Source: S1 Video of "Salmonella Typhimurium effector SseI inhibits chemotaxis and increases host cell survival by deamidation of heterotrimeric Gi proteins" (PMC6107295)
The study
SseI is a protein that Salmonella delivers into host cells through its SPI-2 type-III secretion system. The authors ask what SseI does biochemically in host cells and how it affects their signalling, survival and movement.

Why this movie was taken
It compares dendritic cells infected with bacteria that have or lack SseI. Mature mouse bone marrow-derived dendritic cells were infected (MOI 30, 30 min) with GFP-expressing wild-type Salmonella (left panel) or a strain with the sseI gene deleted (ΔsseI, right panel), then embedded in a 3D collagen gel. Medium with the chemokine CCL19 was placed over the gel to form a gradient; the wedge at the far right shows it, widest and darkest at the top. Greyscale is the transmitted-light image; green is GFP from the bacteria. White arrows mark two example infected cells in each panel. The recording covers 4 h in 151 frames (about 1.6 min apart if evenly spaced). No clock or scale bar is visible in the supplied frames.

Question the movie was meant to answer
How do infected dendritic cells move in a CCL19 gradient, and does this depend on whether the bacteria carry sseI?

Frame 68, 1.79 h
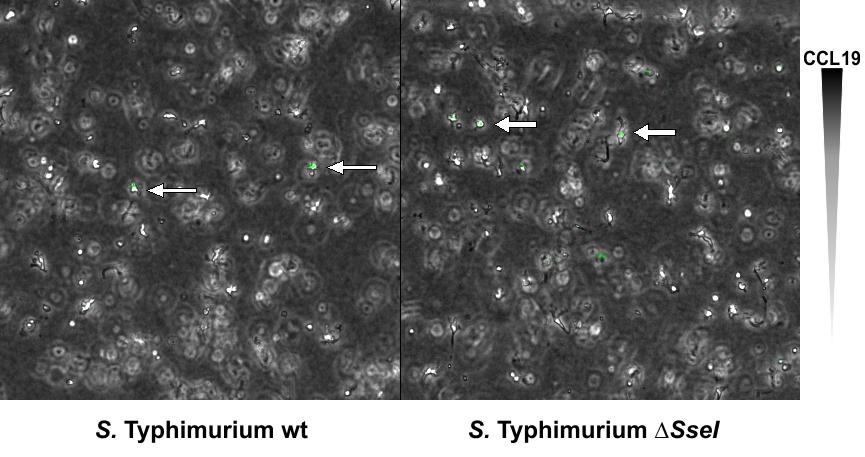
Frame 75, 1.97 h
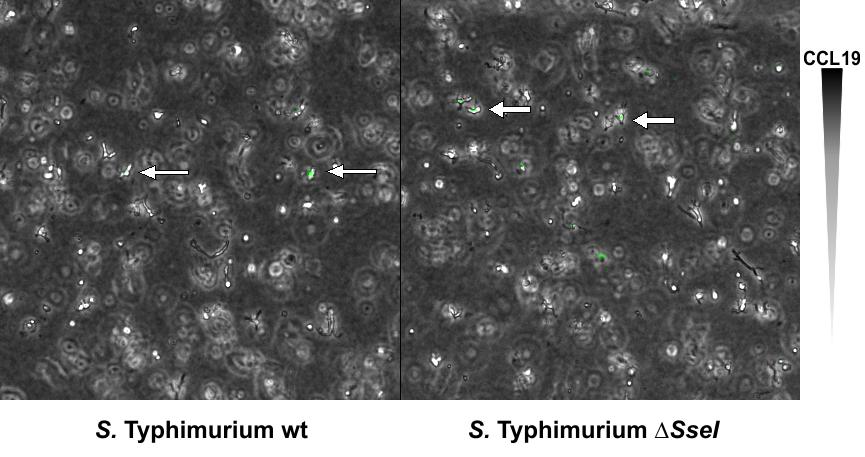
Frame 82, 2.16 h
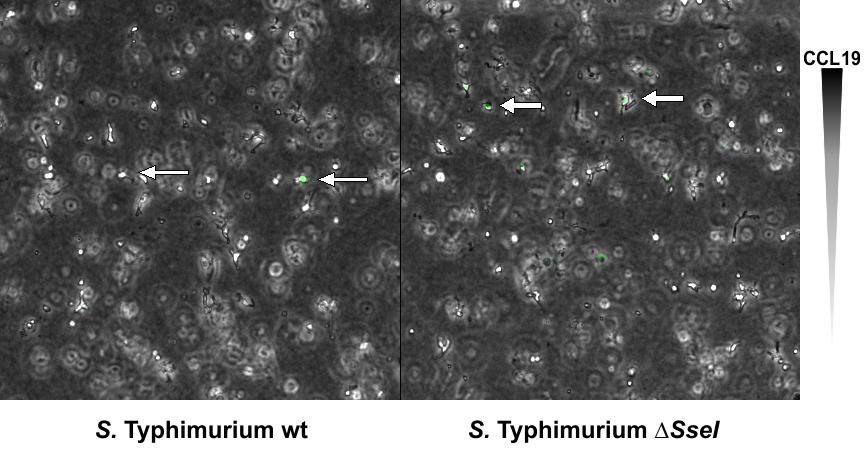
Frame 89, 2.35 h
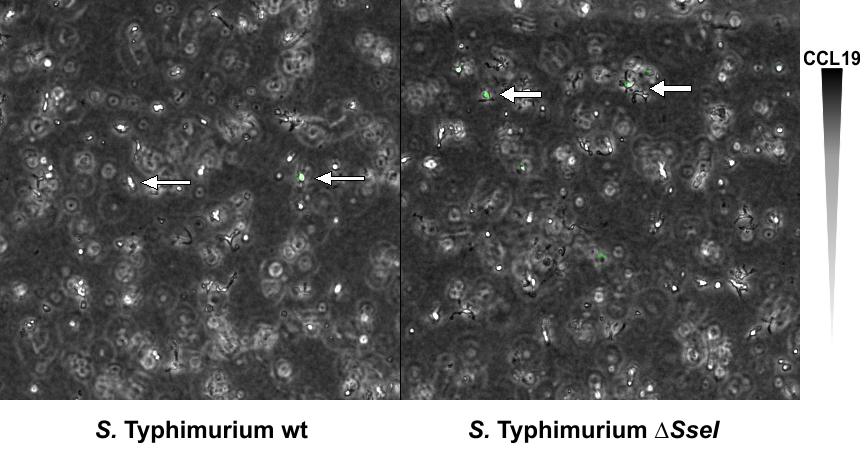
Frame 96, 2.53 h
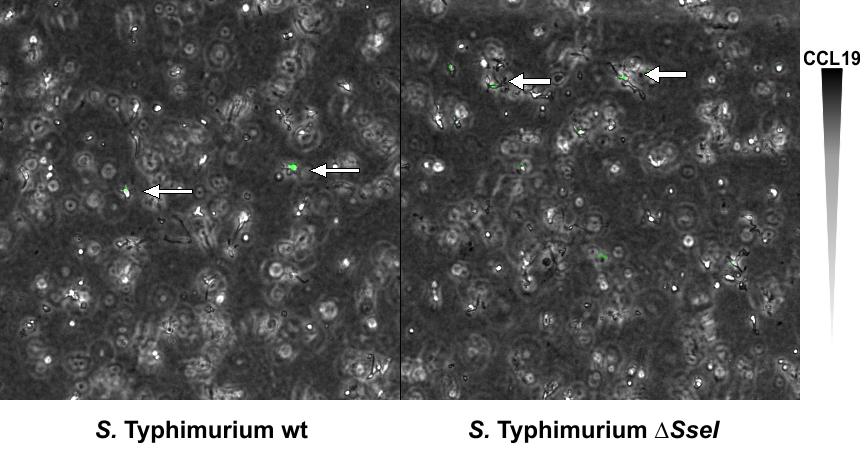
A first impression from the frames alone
The wild-type carrier is directionally persistent across the gradient rather than simply unsteady. Seen: after about 1.8 h this cell gains almost no height. From about 1.9 to 2.75 h it travels several cell widths toward the neighbouring wild-type carrier. It then turns back and travels about five widths the other way by 3.81 h, ending near its earlier lateral position. The return sweep covers about five widths in about 1 h, close to the average uphill speed of the marked ΔsseI carriers. The notes describe impaired persistence, but this track keeps both speed and direction over long stretches, with its axis turned roughly across the gradient. Inference: protrusion, rear contraction and polarity memory would all be intact, and only the coupling of the front to CCR7/Gi input would be lost. Uncoupling the compass from the polarity engine is a more specific phenotype than wandering. A collagen seam, bulk flow or a sideways local gradient could do the same.

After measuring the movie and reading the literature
Infected cell wanders sideways without climbing the gradient
One dendritic cell carrying wild-type Salmonella kept crawling at normal speed but stopped climbing the chemical gradient; its sideways there-and-back excursion is real but fits ordinary wandering, and the paper already reports lost direction with normal speed.

Two tests that the first reader's claim needs cannot be run here: dendritic cells in uniform CCL19, and an image of the collagen. Intrinsic persistence therefore stays untested.

Dendritic cells normally crawl up a CCL19 gradient. The first reader saw one cell carrying wild-type Salmonella stop climbing at 1.8 h and sweep left, then right, and proposed that its polarity engine is intact and only its compass lost.

The excursion is real, in 1 of 2 marked wild-type carriers. GFP was followed in 151 of 151 frames and by eye. After frame 71 the cell rises 5 px net. It reaches x = 271 at frame 103, then moves 62 px right and 9 px up by frame 144, about 59 px/h; the two marked ΔsseI carriers climb about 57 px/h. Static objects stay put. GFP-negative cells farther away move left or right at chance (15 of 33, then 24 of 47 with the sweep), and 4 of 5 nearby climb during the return leg. One neighbour does echo the sweep weakly, out of step.

Persistence is only partly kept. The leftward leg is tortuous (straightness 0.51-0.56). Over the whole movie the next-step cosine is 0.40 against 0.62 and 0.73, and sharp turns 20% against 10% and 10%, in the ΔsseI carriers. Against this, on the return leg the cell is as persistent as they are (0.44 against 0.40 and 0.45), later values approach one ΔsseI cell, and drift-removed correlations overlap. A gradient itself straightens paths, so the comparison cannot isolate persistence. A lateral axis is weak: near-equal x and y motion at 5 min, mild lateral excess in 10-min steps.

An unbiased walk built from the cell's own steps and turns gives as large a move in some direction in 21-27% of runs, and sideways in 7-9%; a memoryless walk manages 2-6% in any direction. So minutes-scale polarity plus lost bias is sufficient. Elsewhere, 4 of 4 wild-type SseI tracks fail to climb and 2 of 2 C178A tracks climb, but 0 of 8 SseI or Gαi2-Q205E tracks make so large a lateral sweep.

The source paper already reports lost direction with unchanged speed and attributes it to non-polarised Gi activation. The nearest persistence study, in macrophages, found that SseI increases reversals.

I take this as one example of the published phenotype (about 75%), chosen afterwards for its straight return leg. The cause in this cell is inferred, not tested.

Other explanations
1. Intact polarity memory with only the compass uncoupled (first reader). For: speed, the straight return leg, late-phase values near the left ΔsseI cell, overlapping drift-removed correlations. Against: tortuous leftward leg, lower whole-track cosine and more reversals than 2 of 2 ΔsseI cells, though gradient bias itself raises the ΔsseI values. It differs from the best explanation only in degree. About 15%.
2. Sideways gradient, flow or stage drift. For: 1 of 1 nearby GFP-negative tracklet (<60 px) in 68-104 and 3 of 5 in 104-144 share the carrier's sign. Against: farther ones share the sweep's sign at chance (15 of 33; 24 of 47), 4 of 5 nearby tracklets climb in 104-144, static objects stay put. About 2%.
3. Collagen seam or contact guidance. For: one GFP-negative neighbour about 30 px below also fails to climb and moves about 17 px left then 13 px back. Against: it is still at its leftmost at frame 122, after the carrier has returned about 35 px; neighbours climb across the lane. Collagen not imaged. About 7%.
4. Tracking or display artefact. Against: GFP continuous in 151 of 151 frames and agreeing with the eye and the authors' arrow. Below 1%.

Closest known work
PMC6107295 (source, opened): same experiment and conclusion, direction lost with speed kept, via Gi. It also cites pertussis toxin (dendritic cells) and constitutive PI3Kγ (leukocytes) for speed-spared loss of direction.
PMC2777311 (opened): nearest on persistence. WT-infected macrophages make more >90° turns than ΔsseI-infected ones and than uninfected neighbours, without an applied gradient. Same effector, opposite to "persistence spared"; differs in cell type, 2D and 24 h.
PMC9395945 (opened): dendritic cells lose directional persistence within seconds when a CCL19 gradient is removed or made uniform; no infection.
PMC8033042 (opened): dendritic-cell tracks are straighter in a CCL19 gradient than in uniform CCL19; no infection.
PMC8202015 (opened): RGS-insensitive Gαi2 neutrophils move faster, erratically and with poor direction; other cell and lesion.
Left as new: nothing shown. Only the question whether SseI changes intrinsic turning of dendritic cells in 3D stays open.

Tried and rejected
- Tracking the left WT carrier by GFP: too intermittent. Its arrow (150 frames) gives CI -0.01 and 10-min cosine 0.19; arrow position is the authors' annotation, so only crude.
- First S2/S3 colour tracks mixed colours and jumped between cells; replaced by a check, whose S3 tracks have only 41-82 of 120 fixes.
- One bead tracker locked on to the carrier and arrow ('bead'); 'bead2' used.
- A check straightness above 1 came from a dropped last step; recomputed in a check.
- A switch from climbing to not climbing at about 1.8 h, matching GαQE build-up on blots: 1 of 2 marked WT carriers, the other never climbs; not claimed.
- "Reversals doubled" and "isotropic" as blanket statements: narrowed, because the late phase is close to one ΔsseI cell and 10-min steps show a mild lateral excess.

